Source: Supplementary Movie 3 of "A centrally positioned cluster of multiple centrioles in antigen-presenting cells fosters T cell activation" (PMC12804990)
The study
The authors ask how the extra centrioles that some mature mouse dendritic cells (DCs) acquire are arranged when a DC forms an immune synapse with a T cell, and whether this matters for T cell activation. They combine fixed and live imaging, drug treatments and computer modelling.

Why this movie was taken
It is one of four live confocal recordings of early DC-T cell contacts, covering DCs with two or multiple centrioles and with one or several T cells attached. This one shows a DC with multiple centrioles (more than two) and one T cell. The bone marrow-derived DC expresses CETN2-GFP (green, marks centrioles) and was loaded with ovalbumin peptide; the OT-II T cell recognises that peptide and was loaded with the calcium dye Cal520 (also green). DNA is blue (Vybrant DyeCycle Violet). Cells were under agarose and imaged directly after mixing. White arrowheads point to centrioles; the thin white line appears to trace the DC outline. Single panel, one frame every 20 s, clock in min:s from 00:00 to 29:40. Scale bar 10 µm.

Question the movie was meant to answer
Where are the DC's centrioles, relative to one another, the nucleus and the T cell, and does their arrangement change during the contact?

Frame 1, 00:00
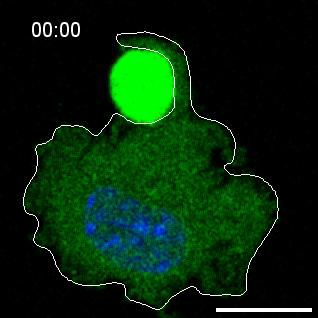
A dendritic cell presents ovalbumin peptide on MHC class II to an OT-II T cell, whose receptor recognises it; binding triggers calcium signalling and builds an immune synapse. Centrioles matter here because they anchor the centrosome, the main microtubule-organising centre, which can direct vesicle traffic and so cytokine delivery. In T cells the centrosome is known to move to the synapse. What a DC does with more than two centrioles is less clear: they could cluster into one organising centre or scatter, near the nucleus or toward the T cell.

The pair is already in contact at the start. The DC, spread to roughly 25 µm, cups the base of the T cell and curls a long arm around its side and far end, giving a broad contact. The T cell is still round and about 7 µm across. Its Cal520 signal fits raised calcium, but it is saturated, so a single frame cannot separate activation from heavy dye loading. The DC nucleus, with the bright chromocentres typical of mouse cells, lies several micrometres back, leaving a wide band of cytoplasm between it and the synapse. CETN2-GFP appears only as its diffuse soluble pool; no centriolar spots stand out, probably because the centrioles lie outside this optical plane, so their arrangement is still unknown.

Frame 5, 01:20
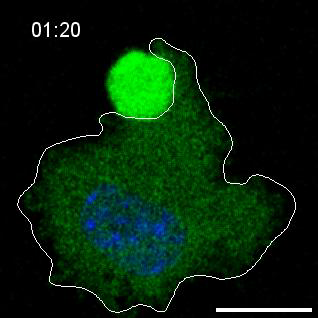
The DC is reshaping its hold on the T cell, giving up part of the wrap while keeping the main contact. The arm over the far end changes little until 00:40, then draws back about 3 µm in 40 s and uncovers that pole. Its base meanwhile widens into a broad wedge along the T cell's flank, and the contact at the T cell's base persists and looks flatter. This speed fits actin-driven protrusion and retraction, probably the restless membrane activity of a mature DC; nothing shows that the T cell is being released.

The T cell's Cal520 signal falls below saturation at 01:20. Cytosolic calcium may be dipping, as it does during oscillations in activated T cells, but the DC's CETN2-GFP pool also dims, so a focus shift or bleaching could contribute.

The DC nucleus stays back from the synapse, and no centriolar spots have appeared, so the edge remodels without visible nuclear repositioning and centriole arrangement remains unknown.

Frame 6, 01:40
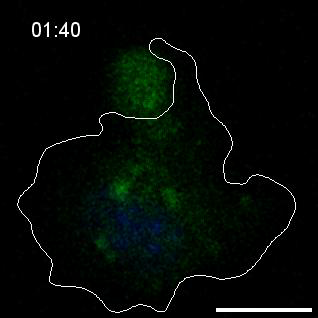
The cells probably did not change much in these 20 s; the optical plane moved. CETN2-GFP, Cal520 and the DNA dye all fade together and blur, so the T cell's sharp dimming cannot be read as falling calcium. This also makes a focus change a likelier cause of its smaller dip at 01:20. The traced DC outline is identical to the one at 01:20 and does not follow what is visible, so it says nothing about whether the DC held its shape.

The new plane seems to miss the DC's thin margins but still cuts its thicker body around the nucleus and a band reaching the T cell, which remains at the contact.

Green-channel patches that could be CETN2-GFP or autofluorescence now stand out in the DC: two about 5 µm apart beside the nucleus on its T cell side, a pair at the opposite nuclear edge, and a fainter one in the side lobe. At 1–2 µm and blurred, they could be out-of-focus centrioles, but autofluorescent endolysosomes are as plausible. No arrowhead marks them, so centriole arrangement stays unresolved.

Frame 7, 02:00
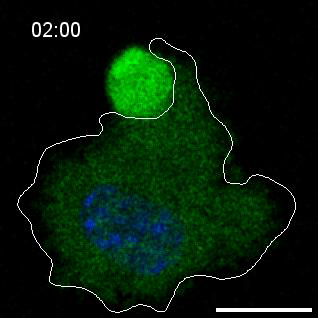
The contact is holding: the T cell stays round and seated against the DC, whose CETN2-GFP-containing wedge still runs along its flank. Cal520, the DC's CETN2-GFP pool and the DNA signal all recover together within 20 s, each to roughly three quarters of its 01:20 level. The T cell is as bright relative to the DC as it was then, which supports a transient optical change at 01:40 rather than a collapse and rebound of T cell calcium. Its Cal520 is consistent with continuing calcium signalling, though heavy dye loading would look similar.

Back near this plane, the DC nucleus is an oval set several micrometres from the synapse, with a broad band of cytoplasm between. CETN2-GFP is diffuse there and the patches from 01:40 are gone, so those structures probably sit at another depth. Whether they are centrioles or endolysosomes remains open.

The DC's edge has probably moved since the outline was drawn: cytoplasm spills slightly past it near the side lobe and falls short of it along the opposite margin.

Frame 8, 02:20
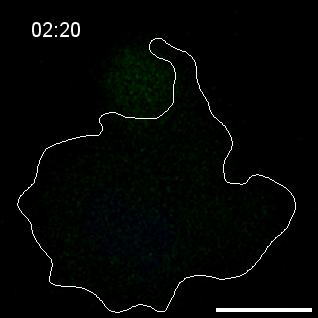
Neither cell visibly changed its behaviour in these 20 s. The T cell's Cal520, the DC's CETN2-GFP pool and the DNA dye all dim severalfold together, and calcium in one cell could not fade a DNA stain or a GFP in another, so this is a loss of focus or excitation and not the T cell switching off its calcium signal. What remains is enough to show that the pair is intact: the T cell still sits on the DC at the same place and stays brighter than it, and the DC nucleus keeps its position and distance from the synapse.

Unlike at 01:40, no larger patches appear beside the nucleus, so the two dim frames probably do not sample the same depth. CETN2-GFP shows only noise-level specks, too weak to call centrioles, and their absence here says nothing about where the centrioles lie. T cell calcium likewise cannot be judged from this moment.

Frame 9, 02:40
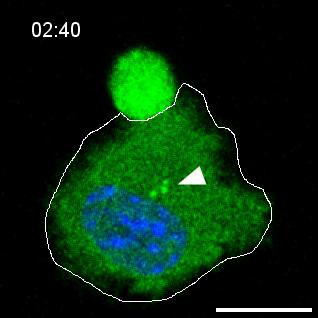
The DC's extra centrioles now show themselves as one compact group beside the nucleus rather than scattered through the cell. At least three CETN2-GFP spots, roughly 1 µm apart and spanning about 1.7 µm, lie next to the nuclear edge on the side facing the T cell, the nearest about 7 µm from the contact. Most likely the optical plane has reached them, as centrioles would not assemble within 20 s, so this says nothing about movement. Such a cluster could act as one microtubule-organising centre, not docked at the synapse. The patches at 01:40, several micrometres apart and some across the nucleus, now look less like centrioles, though others may lie out of plane.

The DC now holds the T cell mainly at its base, with only a short, broad flank protrusion left of the long arm. Because the earlier trace was carried through dim frames, the timing of this retraction is uncertain. Cal520 is bright again, but CETN2-GFP and the DNA dye recover much more strongly, so relative to the DC the T cell is only a little over half as bright as at 02:00. Its calcium may have fallen, or this plane may cut it less centrally, as its narrower profile suggests.

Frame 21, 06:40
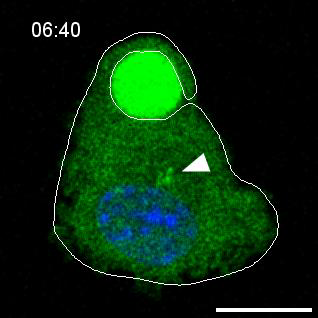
The DC re-engulfs the T cell, so the earlier retraction was not the start of release. Until 04:40 it mainly grips the T cell's base; the old flank protrusion then rises briefly to 05:00. Between 05:00 and 05:20 an arm appears along the opposite flank, about 5 µm tall and filled with CETN2-GFP. It crosses the far end by 06:00 and curls down the other side by 06:40, leaving the T cell almost ringed. Rising 5 µm in 20 s is fast even for actin-driven protrusion, so a sheet swinging in from another depth probably contributes. The wrap probably enlarges the area where peptide-MHC meets receptors.

From a low around 03:00–03:20, the T cell's Cal520 climbs to near saturation by 06:40, while the DC's CETN2-GFP pool does not brighten. That favours a real calcium rise, already under way before the wrap, although better centring of the T cell could contribute; the plane does shift, as at 04:20, when the T cell's profile is blurred and smaller.

The centrioles do not follow the arm. They flicker in visibility but remain one compact group beside the nucleus. They move about 1.4 µm toward the T cell, bringing the nearest spot to some 5.5 µm from the contact, but the nucleus moves as far, so it is not clear docking.

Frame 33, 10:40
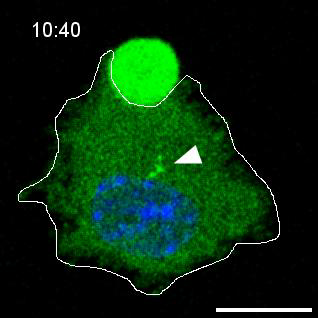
The DC withdraws its wrap for a second time but keeps the synapse at the T cell's base, so the arm appears to be a passing phase of membrane activity. The ring lasts until 07:20, its tip pulls back to the far end by 08:00, and by 08:40 that pole is bare. A shallow cup remains from 09:20, and a short protrusion climbs one flank again by 10:40. Meanwhile the DC's rounded rear margin becomes angular and spiky, so the remodelling is not confined to the synapse.

Cal520 stays at or near saturation after the wrap is lost. The wrap is therefore probably not needed to keep calcium high, though saturation could hide a modest fall.

The centrioles come closest to the T cell here, but as passengers of the nucleus. Three CETN2-GFP spots, 1.1–1.4 µm apart, now form a chain of 2–2.4 µm from the nuclear edge, longer than at 02:40, through real spacing or a better-aligned plane. Chain and nucleus advance together until about 08:00, while the contact hardly moves, so the nearest spot is some 4.3–4.5 µm from it between 08:00 and 09:00. The T cell base then shifts away by over 1 µm and the gap reopens to about 5.5 µm by 10:40. This looks like nuclear and whole-cell drift rather than docking.

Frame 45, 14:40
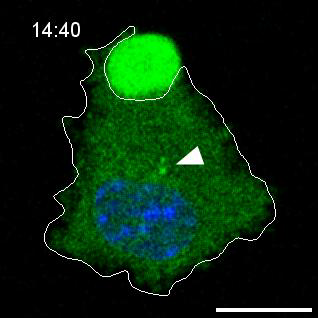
The DC keeps probing around the T cell while the synapse at its base holds. Protrusions climb both flanks almost to the far end by 11:20, then behave independently: one recedes from 12:40, while the other flickers over the far pole, with its traced tip there at 11:00, 12:20, 13:20 and 14:40 and withdrawn between. That tip is too thin to separate well from the bright T cell. This fits local actin turnover rather than one coordinated engulfment. The DC's lateral spike also withdraws as its body narrows toward the contact.

The T cell becomes slightly wider than tall, about 7.6 by 6.8 µm, with a flatter base, clearest from 13:20. It may be spreading on the DC, though compression by the agarose or DC could contribute. Cal520 stays near saturation, consistent with sustained calcium signalling.

The centrioles remain a chain of about 2–2.4 µm beside the nucleus until 14:20. The contact shifts at least 0.6 µm away, but they do not follow, so the nearest spot is now 6.3–7 µm from it, further evidence against docking. Only two spots are clear at 14:40; the third, visible at 14:20, has probably left the optical plane.

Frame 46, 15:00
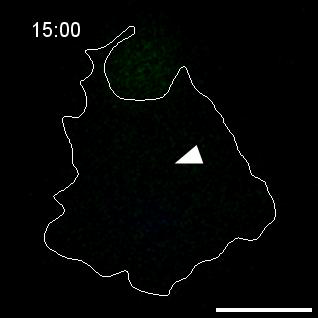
Neither cell visibly changes its behaviour in these 20 s. The T cell's Cal520, the DC's CETN2-GFP pool and the DNA dye all collapse together, as they did at 02:20. A fall in T cell calcium could not dim a GFP and a DNA stain in the DC, so a brief loss of focus or excitation is much more likely than the T cell ending its calcium signal.

The pair appears intact. The T cell's faint Cal520 still fills the DC's cup and remains brighter than the DC, and the residual DNA signal lies where the nucleus was, set well back from the contact.

No CETN2-GFP spot rises above noise, so the centriole cluster can be neither confirmed nor excluded here; the arrowhead and DC outline match 14:40 and seem to be carried over. The state of the thin arm over the T cell's far pole is equally unknown.

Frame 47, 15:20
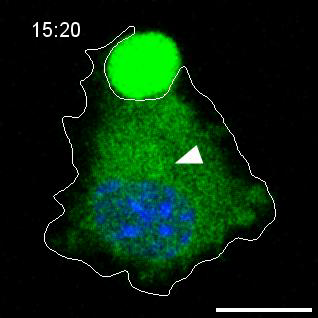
The contact has survived the dim frame: the T cell sits in the same cup on the DC, still slightly wider than tall. Its Cal520 returns to saturation together with the DC's CETN2-GFP pool and the DNA dye, which supports a brief optical loss at 15:00 rather than a calcium collapse. Calcium signalling probably continues, though saturation still hides modest changes.

The DC nucleus is sharp again, with clear chromocentres, and remains about 8 µm back from the synapse. No clear centriole chain stands out from the brighter diffuse CETN2-GFP; there is only a faint speck, barely above noise, at the nuclear edge where the innermost spot lay at 14:20. The cluster has probably been left mostly at another depth; dispersal within 40 s is much less likely, and no clear spots appear elsewhere in the DC.

CETN2-GFP stops up to 2–3 µm short of the unchanged outline along the flanks and rear. This plane may cut a narrower part of the DC, or its thin margins may be too faint to see, so neither retraction nor persistence of the arm over the T cell can be judged.

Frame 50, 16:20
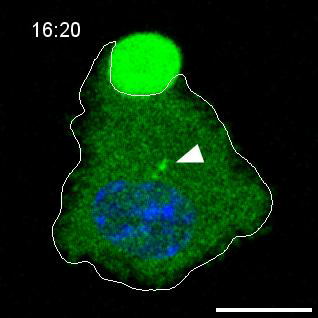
The DC's centrioles are still one compact group next to the nucleus, so their disappearance at 15:20 was a change of depth and not dispersal. By 15:40, two clear CETN2-GFP spots and a fainter third are back in line. The two clear spots are only about 0.7–0.8 µm apart, against 1.1–1.2 µm at 14:40, and they merge by 16:20. The chain may have tilted relative to the plane, or drawn together; one plane cannot tell. The chromocentre pattern also changes, and diffuse GFP again fills the DC's flanks and rear, so 15:20 mostly cut a narrower part of the cell.

The chain otherwise stays put, about 7 µm from the contact. Only the traced outline of the cup is redrawn by 16:20; the T cell's base does not measurably move. The cluster is not docking.

The DC again gives up its hold on the far pole: the traced arm tip falls back to one flank by 16:20, and the spiky margin smooths. The arm itself is too thin to time well, but the basal contact persists. Cal520 eases just below saturation in part of the T cell, most clearly at 16:00, which could be a modest calcium decline or the new plane; calcium probably remains raised.

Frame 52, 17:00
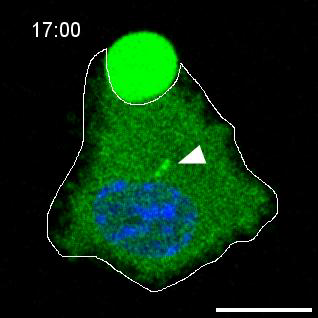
The T cell settles slightly deeper into the DC, which now holds it in a rounder, more even cup. Its base bulges about 0.6 µm further into the DC while its far pole hardly moves, and it regains a roughly circular profile. The flatter, wider shape I read as possible spreading was therefore not lasting, at least in this plane. T cell rounding and DC membrane rising around it could both contribute, as could a slightly different optical section.

The centrioles stay clustered by the nucleus, with an elongated outer spot and a smaller inner one in the same line, spanning about 1.6 µm. The nearest is about 7 µm from the contact, slightly closer than at 16:20, mainly because the T cell base advanced; the chain and nucleus move little. This is not centriole docking.

Cal520, CETN2-GFP and DNA signal dip together at 16:40 and recover by 17:00, again suggesting an optical loss. Cal520 returns to saturation while the GFP brightens too, so its slight easing at 16:20 was probably not a lasting calcium decline.

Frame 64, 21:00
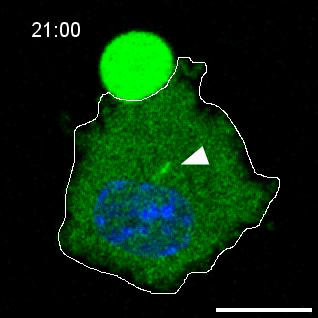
The DC's even cup at 17:00 was short-lived: it now grips the T cell on one side while keeping the basal synapse. The edge along one flank steps down from 17:00 and falls fastest between 18:20 and 19:00, losing about 4.5–5 µm in total. The opposite protrusion broadens, jumps more than 2 µm between 18:40 and 19:00 and then wavers, with faint CETN2-GFP confirming cytoplasm there at 21:00. Such independent flanks again fit local actin turnover.

The T cell leans slightly toward its uncovered side, probably because the DC's support has become lopsided. It does not detach. Its Cal520 is still nearly saturated, with slight speckling around 20:00–20:40 that is too small to call a calcium decline.

The centriole cluster ignores this remodelling. One to three CETN2-GFP spots stay in line beside the nucleus, which is also steady, the nearest about 7–7.5 µm from the contact. The varying spot number probably reflects depth. When all three show, as at 18:20 and 19:40, they span about 1.6–1.7 µm. The cluster shows no sign of dispersing or of tracking the side that holds on.

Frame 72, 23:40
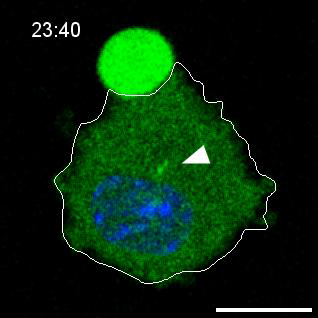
The DC turns its one-sided grip into a broad, tapering buttress while keeping the T cell on the same basal synapse. Until 21:20 the flank protrusion is blunt and ragged over a narrow waist. By 22:00 CETN2-GFP-containing cytoplasm fills the waist, and from 22:40 the protrusion is a pointed wedge against the T cell. Actin turnover probably reshapes it locally. The lateral lobe broadens and then shrinks by 23:20, and the rear edge draws in about 1 µm, so the DC is remodelling its whole margin.

The T cell again becomes slightly wider than tall (about 8 by 7 µm), with a flatter base from 22:40. As this shape reversed before, it could be renewed spreading or passing deformation. Cal520 stays near saturation; its light speckling at 23:20 is too small to show falling calcium.

The centrioles remain one short cluster, usually resolved as two CETN2-GFP spots. Both nucleus and contact shift by 0.5 µm or less, leaving the cluster about 1 µm from the nucleus and 7 µm from the synapse, still undocked.

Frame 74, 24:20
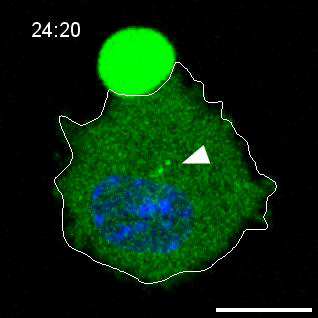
The synapse and the centriole arrangement both come through another brief optical loss unchanged. At 24:00 Cal520, CETN2-GFP and the DNA dye collapse together and recover by 24:20, so the T cell has probably not interrupted its calcium signalling. Its Cal520 returns fully saturated, and it sits on the same flattened base beside the DC's wedge.

The centrioles are better resolved on return: two clear CETN2-GFP spots about 1 µm apart, with a fainter third toward the nucleus, where 23:40 showed mostly a blurred streak. A slight change in depth probably explains this better than centrioles separating. The chain still starts within about 1 µm of the nucleus and ends about 7 µm from the contact, so it remains clustered and undocked.

The DC's outline gains a spike of about 2 µm on the flank opposite the wedge. Faint CETN2-GFP already lay outside the trace there at 23:40, so this is probably an existing protrusion moving into the plane, though real extension could contribute.

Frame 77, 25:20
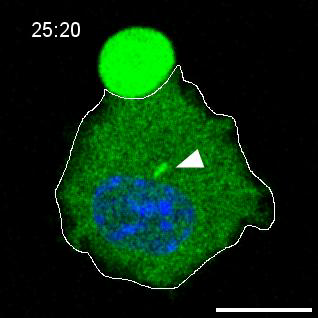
The DC smooths out the flank opposite its wedge while keeping the T cell on the same basal synapse. The spike there has merged into a shoulder by 24:40, and by 25:20 CETN2-GFP-containing cytoplasm fills the former notch, leaving a straight slope up to the contact. Actin-driven spreading between spike and contact would explain this, though the trace encloses some dark margin. The wedge persists. The T cell's flat base becomes rounded again from 24:40 and sits about 0.3 µm deeper, so the flattening was once more a passing deformation. Its Cal520 stays near saturation.

The centrioles now merge into one bright streak beside the nucleus. It covers almost the same 1.5–2 µm as the earlier chain, so the spots are probably unresolved at a slightly different depth rather than packed closer; the chromocentre pattern also changes by 25:20. The cluster stays within 1 µm of the nucleus and about 7 µm from the contact, still without docking.

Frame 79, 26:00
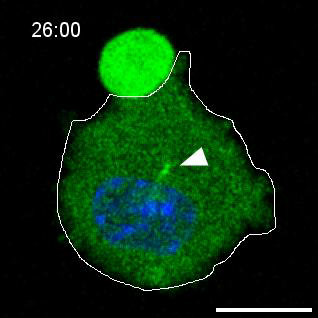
The DC stretches its wedge into a narrower finger along the T cell's flank, renewing its one-sided grip while the basal synapse holds. The tip climbs about 1.4 µm by 26:00 and contains faint CETN2-GFP. Actin-driven protrusion could do this within 40 s, though a thin arm entering the plane would look similar. The opposite flank loses its straight slope and becomes a shoulder with a notch below the T cell, so its smoothing at 25:20 was brief. CETN2-GFP-containing cytoplasm fills more of the lateral lobe, while the rear outline rounds, although parts of that margin remain dark.

All signals collapse together at 25:40, another optical loss. Cal520 returns bright but speckled and no longer mostly saturated, although the DC's CETN2-GFP pool and DNA dye are as bright as at 25:00, when the T cell was saturated. This hints at a modest calcium decline, but dye bleaching or a less central cut through the T cell could do the same.

The centriole streak looks fainter and more upright, which a small tilt or depth change could explain. It moves about 0.5 µm and stays beside the steady nucleus, about 7.5 µm from the contact: clustered, and following neither the finger nor the synapse.

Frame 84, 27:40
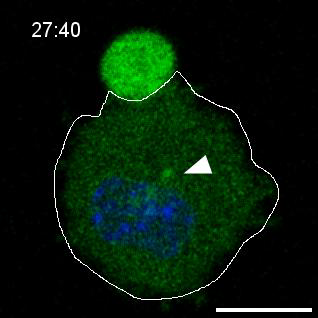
The DC withdraws the finger it had just raised along the T cell's flank, so its latest one-sided grip was again brief, while the basal synapse persists. The tip steps down about 2 µm between 26:00 and 27:00, and the cytoplasm containing CETN2-GFP recedes with it to a short, broad peak. This steady retreat fits actin-driven retraction, probably the same local turnover as before. The T cell's flattened base rounds by 26:20 and sits slightly deeper in a shallow cup.

Cal520 stays at the slightly lower, speckled level of 26:00 until 27:20, while the DC's CETN2-GFP pool is only a little dimmer than before 25:40. A modest fall in calcium remains possible. The clear drop at 27:40 is different: CETN2-GFP and, less strongly, the DNA dye dim too, so it is probably mainly optical.

The centrioles remain one cluster 1–2 µm from the nucleus and about 8 µm from the contact, undisturbed by the retraction. The streak shortens to one bright spot with a faint tail, then a single blur at 27:40. The nucleus, meanwhile, shows a notched rear edge and new chromocentre pattern from 27:00, so a change of depth or tilt is likelier than centriole loss or merging.

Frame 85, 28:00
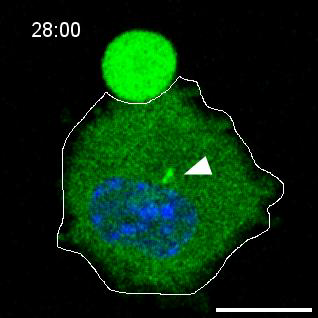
The T cell's Cal520 recovers within 20 s, and the DC's CETN2-GFP pool and DNA dye recover with it, so the drop at 27:40 was mainly optical and calcium signalling probably continues. The recovery is not complete, however: CETN2-GFP is as bright as at 25:20, yet the T cell, fully saturated then, is still speckled. Its calcium may therefore be modestly lower than before 25:40, though bleaching of the dye or a less central cut could explain it. The T cell is nearly circular and remains on the same basal synapse.

The centrioles again form a short streak of about 1.5 µm, with a hint of two joined spots, where 27:40 showed one blur. The nucleus also regains a fuller oval shape, so a change of focus explains both better than centrioles separating. The cluster lies within about 1 µm of the nucleus and nearly 8 µm from the contact, still undocked.

The DC's margin looks more angular: the flank peak is blunter, the lateral lobe is notched and a rear corner juts out. Some of this could be actin-driven remodelling, but much of the traced edge lacks CETN2-GFP, so thin protrusions entering the plane are equally possible.

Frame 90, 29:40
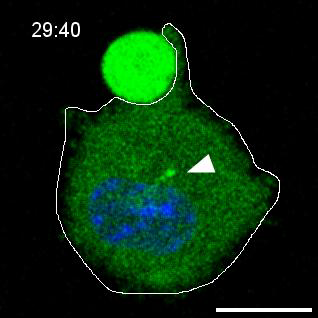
The DC ends the recording by gripping the T cell's flank again, on top of a basal synapse that has lasted throughout. The flank peak rises under 1 µm by 28:40 and then holds until 29:20. By 29:40 an arm about 1 µm wide, faintly filled with CETN2-GFP, reaches the far pole, some 5 µm higher. That matches the sudden rise of the wrapping arm between 05:00 and 05:20; an arm swinging in from another depth probably adds to actin-driven extension in both. The opposite flank forms a corner and notch from 29:20, and the rear rounds. The T cell stays round. Its Cal520 is still speckled at 28:20 and 29:00 but climbs closer to saturation at 29:20–29:40, just before and as the arm appears, with little change in CETN2-GFP. Calcium signalling probably continues, with a small fluctuation that focus could also produce.

The centrioles do not respond to the new arm. Their streak only tilts, ending as a bright CETN2-GFP spot with a faint tail toward the nucleus, about 7.5–8 µm from the contact. From 02:40 on, whenever visible, they formed one compact juxtanuclear cluster on the T cell side, without docking or dispersing. In this pair, persistent contact and probable calcium signalling therefore did not require docking, though one optical plane could miss other centrioles.

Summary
A dendritic cell presents ovalbumin peptide to an OT-II T cell; receptor binding normally raises T cell calcium and builds an immune synapse. This pair is already joined at 00:00, and the basal contact lasts to 29:40. The DC keeps remodelling around it, probably by actin turnover. Its first arm is lost by 02:40, a second nearly rings the T cell from 06:40 to 07:20 and is gone by 08:40, a thinner one reaches the far pole on and off from 11:00 to about 16:00, and another stands at 29:40. The T cell flattens and rounds repeatedly. Its Cal520 is relatively low around 03:00, climbs before and during the second wrap, stays near saturation to 25:20, and is modestly lower from 26:00 to 29:00. This is consistent with sustained calcium signalling; the deep dips (such as 02:20 and 15:00) affect every signal and are probably optical. CETN2-GFP resolves the centrioles at 02:40 as at least three spots beside the nucleus, a possible single microtubule-organising centre. They remain a short chain or streak whenever visible, while the DC's edge changes by many micrometres.

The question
The centrioles lie in one group on the T cell side of the nucleus, starting within 1–2 µm of it. Where three spots are resolved the chain spans about 1.7 µm at 02:40, 2–2.4 µm from 07:40 to 14:20, and about 1.6–1.7 µm at 17:00–19:40, then mostly a streak. The shortening coincides with a refocus, so tilt or depth may explain it. The nearest spot goes from about 7 µm from the T cell to a minimum near 4.3–4.5 µm at 08:00–09:00, as chain and nucleus advance together. The gap then widens to 6.3–7 µm by 14:40, mostly because the T cell shifts away, and to 7.5–8 µm at the end, when the bright spot also slips back slightly. The centrioles neither dock, disperse nor follow the arms. Docking might have been expected, since DC centrosome reorientation toward the T cell has been reported (reviewed in PMC4780025, PMC7900162). In companion recordings, a two-centriole DC keeps its pair on the far side of the nucleus from its T cell, and a multi-centriole DC with two T cells separates its spots by about 3 µm at 04:40 before they regroup by 08:00, so tight grouping is not fixed in every cell. The movie answers position and stability fairly clearly, but only partly overall. The best frames are 02:40, 10:40, 14:20 and 24:20; those before 02:40 and at 15:20 show no clear cluster, probably because of depth. One plane cannot give the full centriole number, exclude distant centrioles or follow spacing in depth, and earlier repositioning may have been missed.

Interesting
1. The DC repeatedly wraps and uncovers the T cell, its two flanks acting independently, while Cal520 mostly stays high. A stable basal synapse may suffice for signalling, with the arms probing or adding contact. Arms that appear about 5 µm tall within 20 s (05:20, 29:40) may partly swing in from another depth. I am fairly sure of the remodelling but unsure of its role. Volumetric F-actin imaging, Arp2/3 inhibition and peptide-free pairs would test it.

2. The centriole cluster stays beside the nucleus through all this remodelling, and from 02:40 to 08:00 the two move together toward the T cell. It may be tethered to the nucleus and held together by linkers or microtubule forces. The shared movement is clear; tethering is a guess. Disrupting LINC proteins, nocodazole, and EB3 imaging to ask whether all centrioles share one microtubule array would test this.

3. The T cell's reversible flattening (for example about 13:20–16:20 and 22:40–24:20) may be attempted spreading or passive squeezing, and its Cal520 is slightly lower from 26:00 to 29:00 at nearly unchanged DC brightness. I have low confidence in either as biology, since focus shifts and saturation hides changes. Volumetric membrane imaging, with T cell actin inhibited or the agarose varied, and an unsaturated ratiometric calcium dye could show whether signalling changes with shape or coverage.

